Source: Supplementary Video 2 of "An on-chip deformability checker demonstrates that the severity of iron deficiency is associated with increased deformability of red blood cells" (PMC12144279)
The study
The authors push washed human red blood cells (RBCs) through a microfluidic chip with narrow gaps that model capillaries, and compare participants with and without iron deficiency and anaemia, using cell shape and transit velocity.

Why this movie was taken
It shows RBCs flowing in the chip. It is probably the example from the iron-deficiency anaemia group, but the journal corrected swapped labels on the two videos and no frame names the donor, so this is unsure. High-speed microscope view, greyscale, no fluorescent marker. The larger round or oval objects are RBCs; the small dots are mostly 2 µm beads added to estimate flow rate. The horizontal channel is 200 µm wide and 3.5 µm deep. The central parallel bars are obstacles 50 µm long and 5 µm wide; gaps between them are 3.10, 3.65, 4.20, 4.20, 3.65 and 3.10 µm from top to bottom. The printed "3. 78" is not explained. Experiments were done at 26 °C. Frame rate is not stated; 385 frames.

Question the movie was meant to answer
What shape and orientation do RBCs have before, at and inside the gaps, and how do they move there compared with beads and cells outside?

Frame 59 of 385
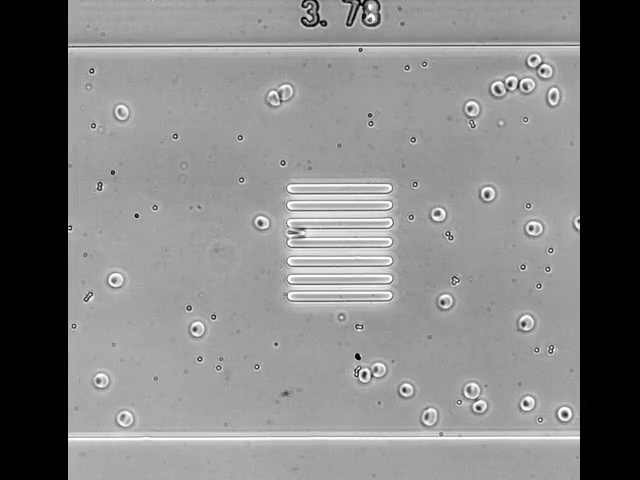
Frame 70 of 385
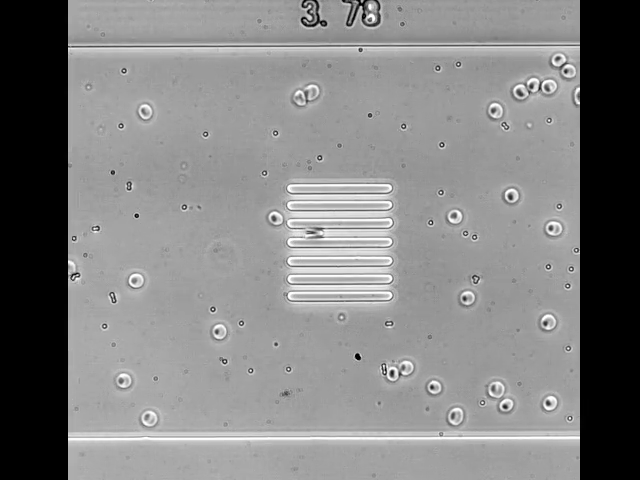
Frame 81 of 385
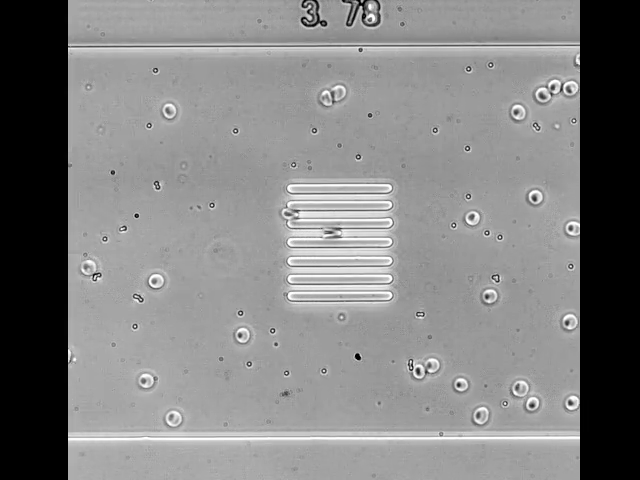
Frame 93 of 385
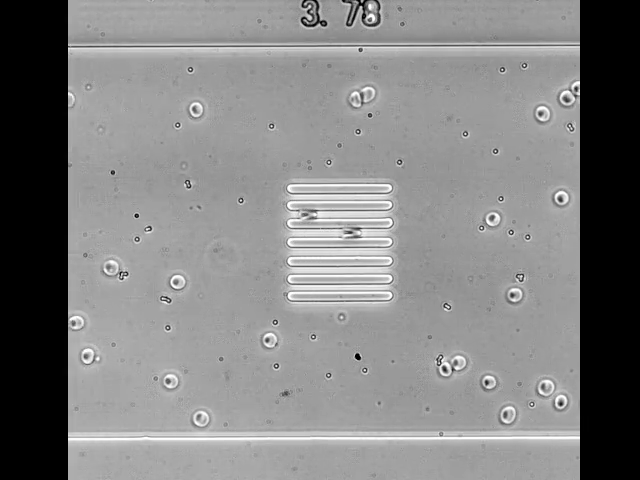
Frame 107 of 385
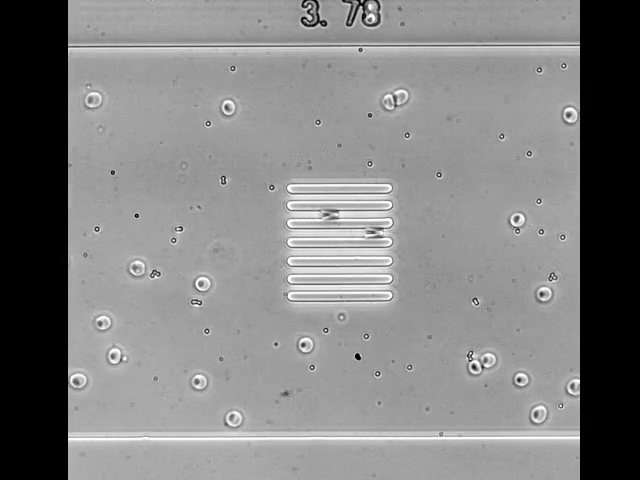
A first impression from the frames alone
Cell speed drops in a step at 3.10 µm instead of falling smoothly with gap width, but width is confounded with position. Seen: the cells in 4.20 and 3.65 µm gaps glide at nearly the same pace (about 0.75–0.8 µm per frame), while those in 3.10 µm gaps move at about 0.4–0.45. Established: at equal pressure drop in a 3.5 µm deep duct, mean fluid speed should fall gradually. My rough estimate is 15–20% from 4.20 to 3.65 µm and a further 10–15% to 3.10 µm. The cells show almost no first step and a second step of about 40%. Inference: a folded cell may be loose in the wider gaps, with fluid leaking past. It may become plug-like at 3.10 µm, because body length (about 9 versus 9–11 µm) changes little while the cross-section shrinks. The strongest alternative is the chip layout: the 3.10 µm gaps are always outermost, where diverted flow could lower the pressure drop. Transit speed would then partly report gap position rather than deformability.

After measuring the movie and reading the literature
No sudden slowdown in the narrowest gaps
In this clip one cell in each of the two wider gaps moved at about the same speed and one cell in the narrowest gap about 40% slower, but the second movie shows no such step and the paper's 120-participant data fall gradually with gap width.

Red cells must fold to enter gaps narrower than themselves, and how fast they then slide is this study's measure of deformability. The first reader saw cells in 4.20 and 3.65 µm gaps move alike and those in 3.10 µm gaps 40% slower, and proposed a leaky-to-plug change or a bias from the narrowest gaps being outermost. The decisive test, beads inside 3.10 µm gaps, cannot be run: none enters one in either movie.

The speeds are right: 0.77, 0.74 and 0.44 µm per frame, steady along each gap, with constant outside flow and similar cell sizes. But each value is a single cell, 1 of 1 per width.

The second movie breaks the pattern. Three cells in 3.65 µm gaps moved at 4.50, 4.11 and 2.71 px per frame, one in a 4.20 µm gap at 3.45 and one in a 3.10 µm gap at 2.68. The 4.50 and 2.71 cells used the same gap, so neither width nor position separates them. The 3.10 µm cell was again slowest, but only just, and was the largest cell measured.

The paper's 120 participants argue most strongly against a step. Read by eye, Fig. 3 medians drop by about 0.13 from 4.20 to 3.65 µm and about 0.13-0.145 from 3.65 to 3.10 µm. As fractions the second drop is somewhat larger (about 35% against 25-27%), a mild steepening. Against those medians, the odd cell here is the fast 3.65 µm one. Such a pattern is not common by chance: 2-15% of simulated draws, for 10-25% cell-to-cell scatter. I therefore hold the absence of a population step at about 90%, and scatter as the reason for this clip at about 75%.

The layout worry is real but small in a flow model: the outer gaps get 93% of the central pressure drop, and empty-gap fluid speeds run 1 : 0.87 : 0.69. The fastest beads in 4.20 and 3.65 µm gaps agree (ratio about 0.90). An earlier chip with its widest gap also at an edge gave one graded trend in 5 of 5 subjects.

The leaky-to-plug idea is untested. One bead in a 3.65 µm gap sped up from 5.97 to 7.54 px per frame as the cell ahead left, hinting at obstruction already at that width, but another bead sped up with no cell ahead.

Conclusion: a graded effect, already plotted in the source paper, that looks like a step in one clip. What makes individual cells fast or slow was not tested.

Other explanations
1. Outer position lowers the pressure drop. Modelled drop 0.98 (3.65) and 0.93 (3.10) of the central gaps; with all gaps equal the outermost would run at 0.91. Real but far below 40%. The older chip, designed 3.5/4.0/4.5 µm top to bottom with the widest also at an edge, still gave one trend, |R|>0.9 in 5 of 5 subjects. As main cause ~4%; as a bias under 10%, ~80% (modelled only; diversion by cells ignored).
2. Leaky cell in wide gaps, plug at 3.10 µm. Needs a step that Fig. 3 lacks. One bead behind a cell in a 3.65 µm gap moved 5.97 px/frame with the cell inside and 7.54 as it left (1 of 1), hinting that a cell already obstructs flow there. Against my use of it: a main-movie bead also sped up with no cell ahead (2.54 to 3.04). ~8%.
3. Cell size. Not in the main movie's three transits; possible for Movie 1's slow 3.10 cell. ~5%.
4. Unusually soft or favourably folded 3.65 cell: a form of the best explanation, untested.
5. Flow drift: excluded by steady by-pass flow, <2%.

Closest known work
Nearest: PMC6190329 (opened), the earlier three-gap deformability checker, cited by the source as its previous chip. Same: parallel 50 µm gaps, graded linear speed-deformation trend, by-pass channels said to stabilise the pressure drop. Differs: three gaps, widest also at an edge; no per-gap pressure estimate in the passages I read.
PMC12144279 (source, opened): Fig. 3 plots speed at the same three widths.
PMC6470855 (opened by word search, a check, only reference list returned; relevance from abstract): simulated RBC in a narrow rectangular channel.
PMC12388591, PMC13303521 (abstracts only): RBCs in other narrow channels.
Left as new: only the modelled per-gap pressure bias, a small technical point.

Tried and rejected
Rejected: flow drift, cell size in the main movie, repeated frames, entrance/exit effects (thirds). First cell segmentation failed, replaced. The blob-size classes of a check were unreliable and not used. The upper 3.10 cell, leaving, gave 0.26-1.27 px/frame: unusable. Absolute comparison with the paper's scale dropped, as outside bead speed ranges 2.0-2.9 px/frame. Went against my reading: the chance simulation gives only 2-15%; 3.10 was slowest in 2 of 2 movies; median drops steepen slightly as fractions. Side note, inference only: free-cell aspect ratio is 0.85 here v 0.75 in Movie 1 (halo-inclusive), so this file may not be the iron-deficiency example. Searches found no reported speed threshold or position effect.

